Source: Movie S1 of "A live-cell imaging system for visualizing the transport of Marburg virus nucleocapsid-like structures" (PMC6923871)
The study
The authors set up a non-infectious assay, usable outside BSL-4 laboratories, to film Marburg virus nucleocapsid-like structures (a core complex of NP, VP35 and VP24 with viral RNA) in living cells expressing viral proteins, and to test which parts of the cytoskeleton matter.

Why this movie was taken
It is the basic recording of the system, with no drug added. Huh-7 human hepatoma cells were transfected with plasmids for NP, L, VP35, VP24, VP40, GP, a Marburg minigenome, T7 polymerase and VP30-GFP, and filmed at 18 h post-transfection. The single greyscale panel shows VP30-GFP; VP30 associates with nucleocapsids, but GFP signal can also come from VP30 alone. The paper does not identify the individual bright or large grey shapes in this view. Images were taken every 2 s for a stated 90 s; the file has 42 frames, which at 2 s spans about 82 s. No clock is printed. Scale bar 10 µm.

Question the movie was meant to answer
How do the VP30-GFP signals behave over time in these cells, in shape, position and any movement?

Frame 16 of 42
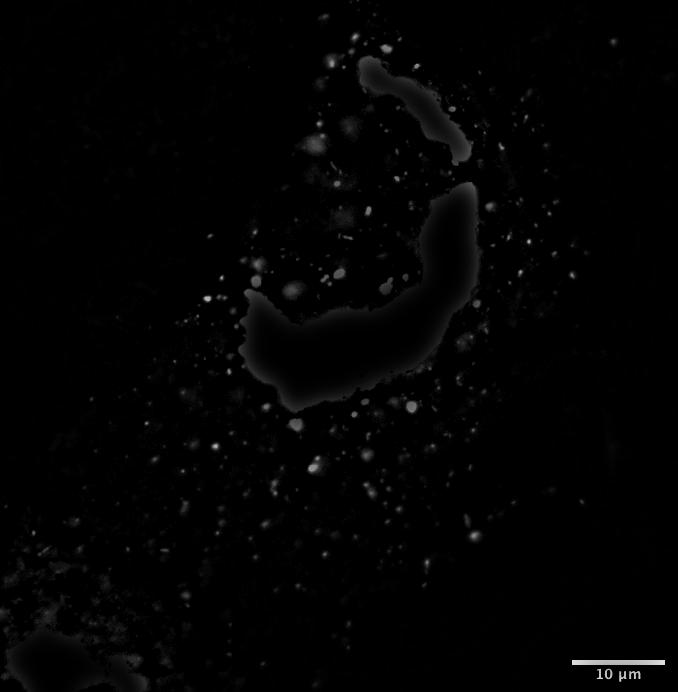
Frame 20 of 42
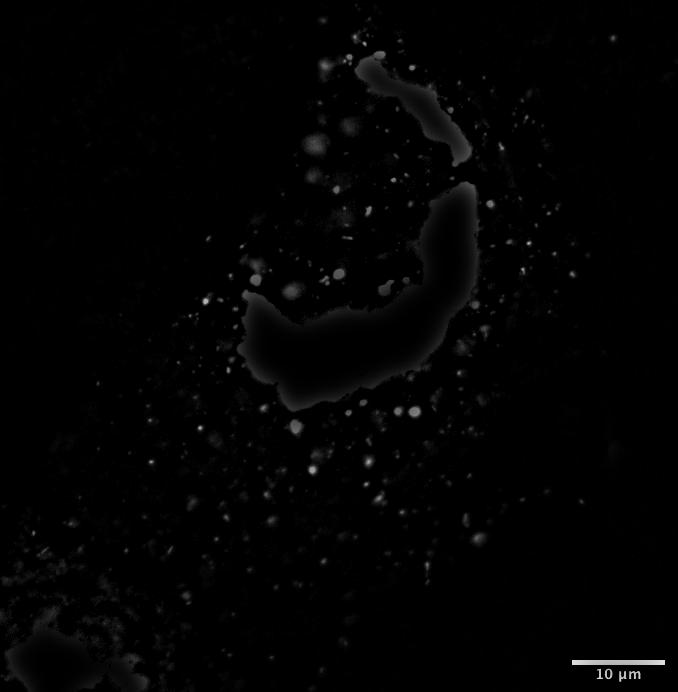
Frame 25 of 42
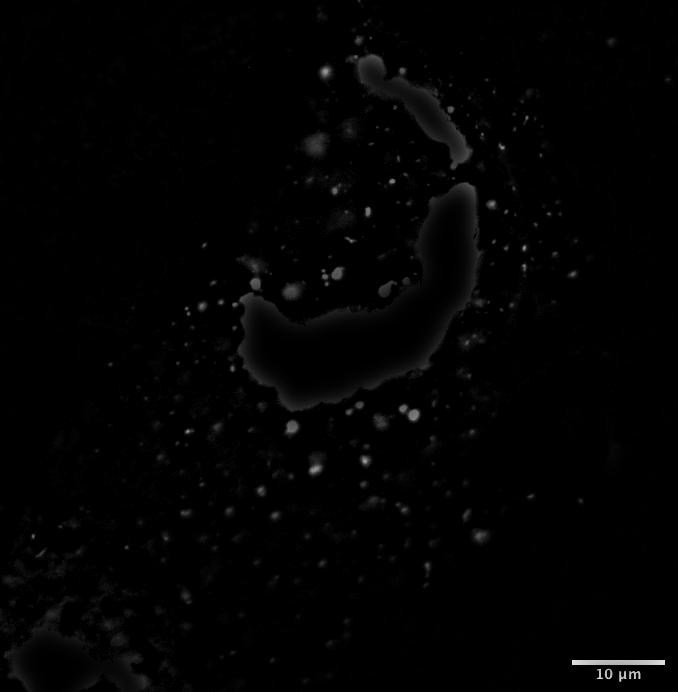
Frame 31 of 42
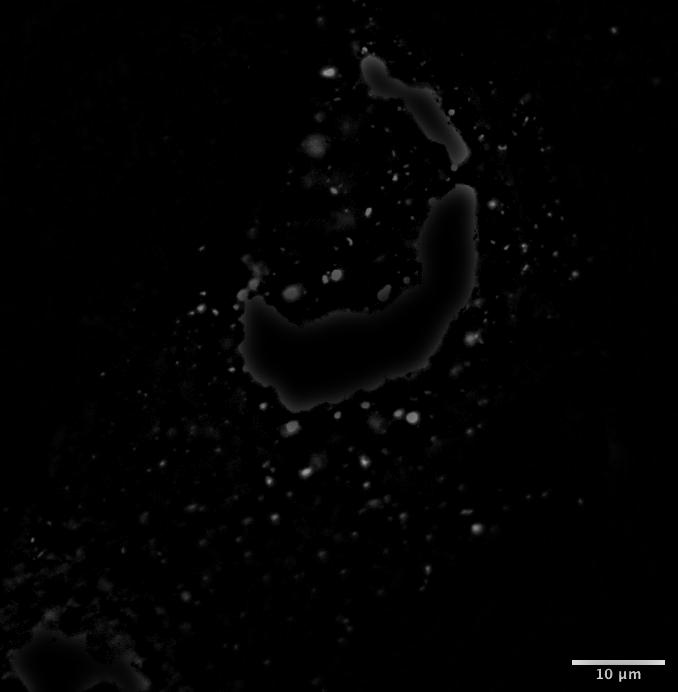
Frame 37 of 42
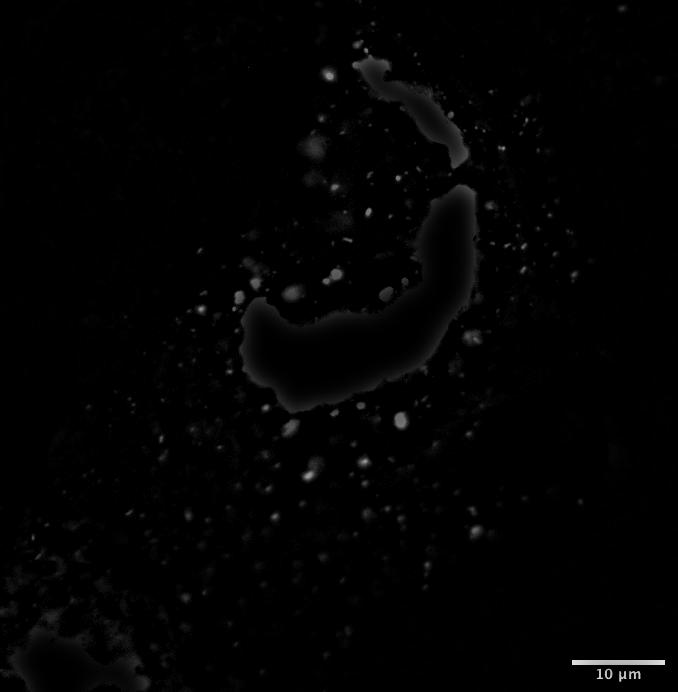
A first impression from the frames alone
Similar-speed traffic in both directions, including runs back toward the presumed inclusion. Seen: puncta meet head-on and part on shared lines (frames 12-16 and 20-31), and at frames 37-42 one runs toward the mass's arm while another nearby runs away. Known: the usual egress picture is movement from inclusions toward the membrane. Inference: direction may not be set by distance from the inclusion, so early transport may be an undirected search with capture at the membrane. Retrieval to inclusions, or non-nucleocapsid cargo, would look the same.

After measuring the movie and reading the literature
Viral particles run both ways at similar speed
In one filmed cell making Marburg virus proteins, glowing specks that travel in straight lines ran toward the large viral mass (15 of 29) about as often and as fast as away from it (12 of 29); the authors had already written that direction varied without known cause.

What cannot be tested comes first. These movies show only VP30-GFP. They carry no NP or actin label, no VP40-free condition and no scored capture at the membrane, so the proposed cause, an undirected search with capture, is untested. One test also leans against a general version of it: runs of at least 3 µm in the DMSO and nocodazole movies go away from the masses more often than toward them (10 to 4 at threshold 6, 12 to 3 at threshold 7).

What is seen is two-way traffic. Marburg nucleocapsids assemble in inclusions and must reach the surface to bud, usually drawn as a one-way trip, as in Fig. 1b. In this movie, on a straight line beyond the lower right margin, two spots approach head-on, form one blob at frames 25-26 and are two again by frame 28. On a line in the lower cytoplasm one spot runs up at 247 nm/s and another comes down at 142 nm/s. Inside the curve one spot heads for the arm at 314 nm/s while a neighbour leaves at 254 nm/s. None of the inward spots examined was seen to enter a mass.

Tracking every straight run over 2 µm gave 29: 12 away from the mass, 15 toward, at 180 and 211 nm/s. Shuffled frame orders gave 6 and 1, and planted movers were recovered about equally in both directions. Relative to the cell outline, runs here lean inward (14 from the edge, 5 to it, p=0.064), with an unreliable outline. Both directions recur in the DMSO movie (11 away, 8 toward) and the nocodazole movie (8, 6); the one cytochalasin D movie has no directed runs. The nocodazole counts are soft, because shuffles gave 3 and 5 against 17.

The best reading is that actin pushes each particle along its own axis or local filaments, with heading only loosely tied to the inclusion. Ebola particles with rear actin tails and changes of direction support this. A weak outward bias remains possible: far from the mass, 23 runs went away and 14 toward, and infected cells are described as showing centre-to-margin movement. Retrieval has little support: 7 of 13 runs within 5 µm of a mass went toward it, 4 away.

The source paper already says, of this movie, 'The direction of movement of each NCLS also varied, though the cause of this variation remains unclear'. Figs 1-3 were viewed; none plots direction. A later paper describes bidirectional movement between connected cells. What remains new is a small count by direction, not a discovery.

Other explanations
(a) A weak outward bias mixed with two-way peripheral movement, about 25%. For: long and distant runs lean outward outside this movie; pooled away share 31/60, interval 0.38-0.65, treating clustered runs as independent. Against: this movie does not lean outward at any threshold, and runs within 5 µm of a mass are 4 away, 7 toward. (b) Retrieval to inclusions, about 5%. For: those 7 near-mass inward runs, and the inward lean from the edge here (14/5). Against: none of the inward runs examined was seen to enter a mass. Inward runs occur in nocodazole, which argues against a microtubule route only as far as the drug worked; no microtubule label, and Methods say 15 µM while legends say 0.15 µM. (c) Non-nucleocapsid VP30-GFP cargo, about 9%: the paper says VP30-only signals move short and randomly, which fits poorly, but there is no NP label. (d) Tracking or drift artefact, about 1%: against it, shuffles at thresholds 6-7, planted movers, kymographs and the cytochalasin movie.

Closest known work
Nearest: PMC6923871 (source, opened): same movie, states varied direction with unclear cause; left as new is only a count relative to the inclusion and speed by direction. PMC12428937 (passage opened): filovirus nucleocapsids move toward and around the plasma membrane and bidirectionally through bridges between cells; same two-way movement, different place. PMC7407605 (opened): Ebola NCLS with rear actin tails and changes of direction; no heading count in what I read. PMC4199773 (passages): centre-to-margin movement in infected cells, which differs. PMC9333320 (review passages): directional transport from inclusions to budding sites. PMC12607913 and PMC12886712 (passages): no inward/outward count in what was returned. The earlier MARV and Ebola live-imaging papers (the source's refs 9 and 10) did not appear in searches and were not read.

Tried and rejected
Loose tracking (about 1000 spots per frame) gave as many runs in shuffled as real order (265 vs 329) and was discarded; a heavy sweep returned nothing. Shuffles at threshold 6 were 3 and 5 against 17 real runs in the nocodazole movie, so its counts are soft; threshold 5 is worse. Edge-based direction: from-edge lean in this movie (14/5), none in DMSO (10/12) or nocodazole (6/7); the edge mask is drawn from signal and unreliable at protrusions, so it is reported but not used. Pass versus rebound at the right-hand line: both spots about 580-670 before (frames 21-24) and 490-580 after (frames 29-31), undecidable. The earlier by-eye speed of about 290 nm/s for the outgoing neighbour was replaced by 254 nm/s.

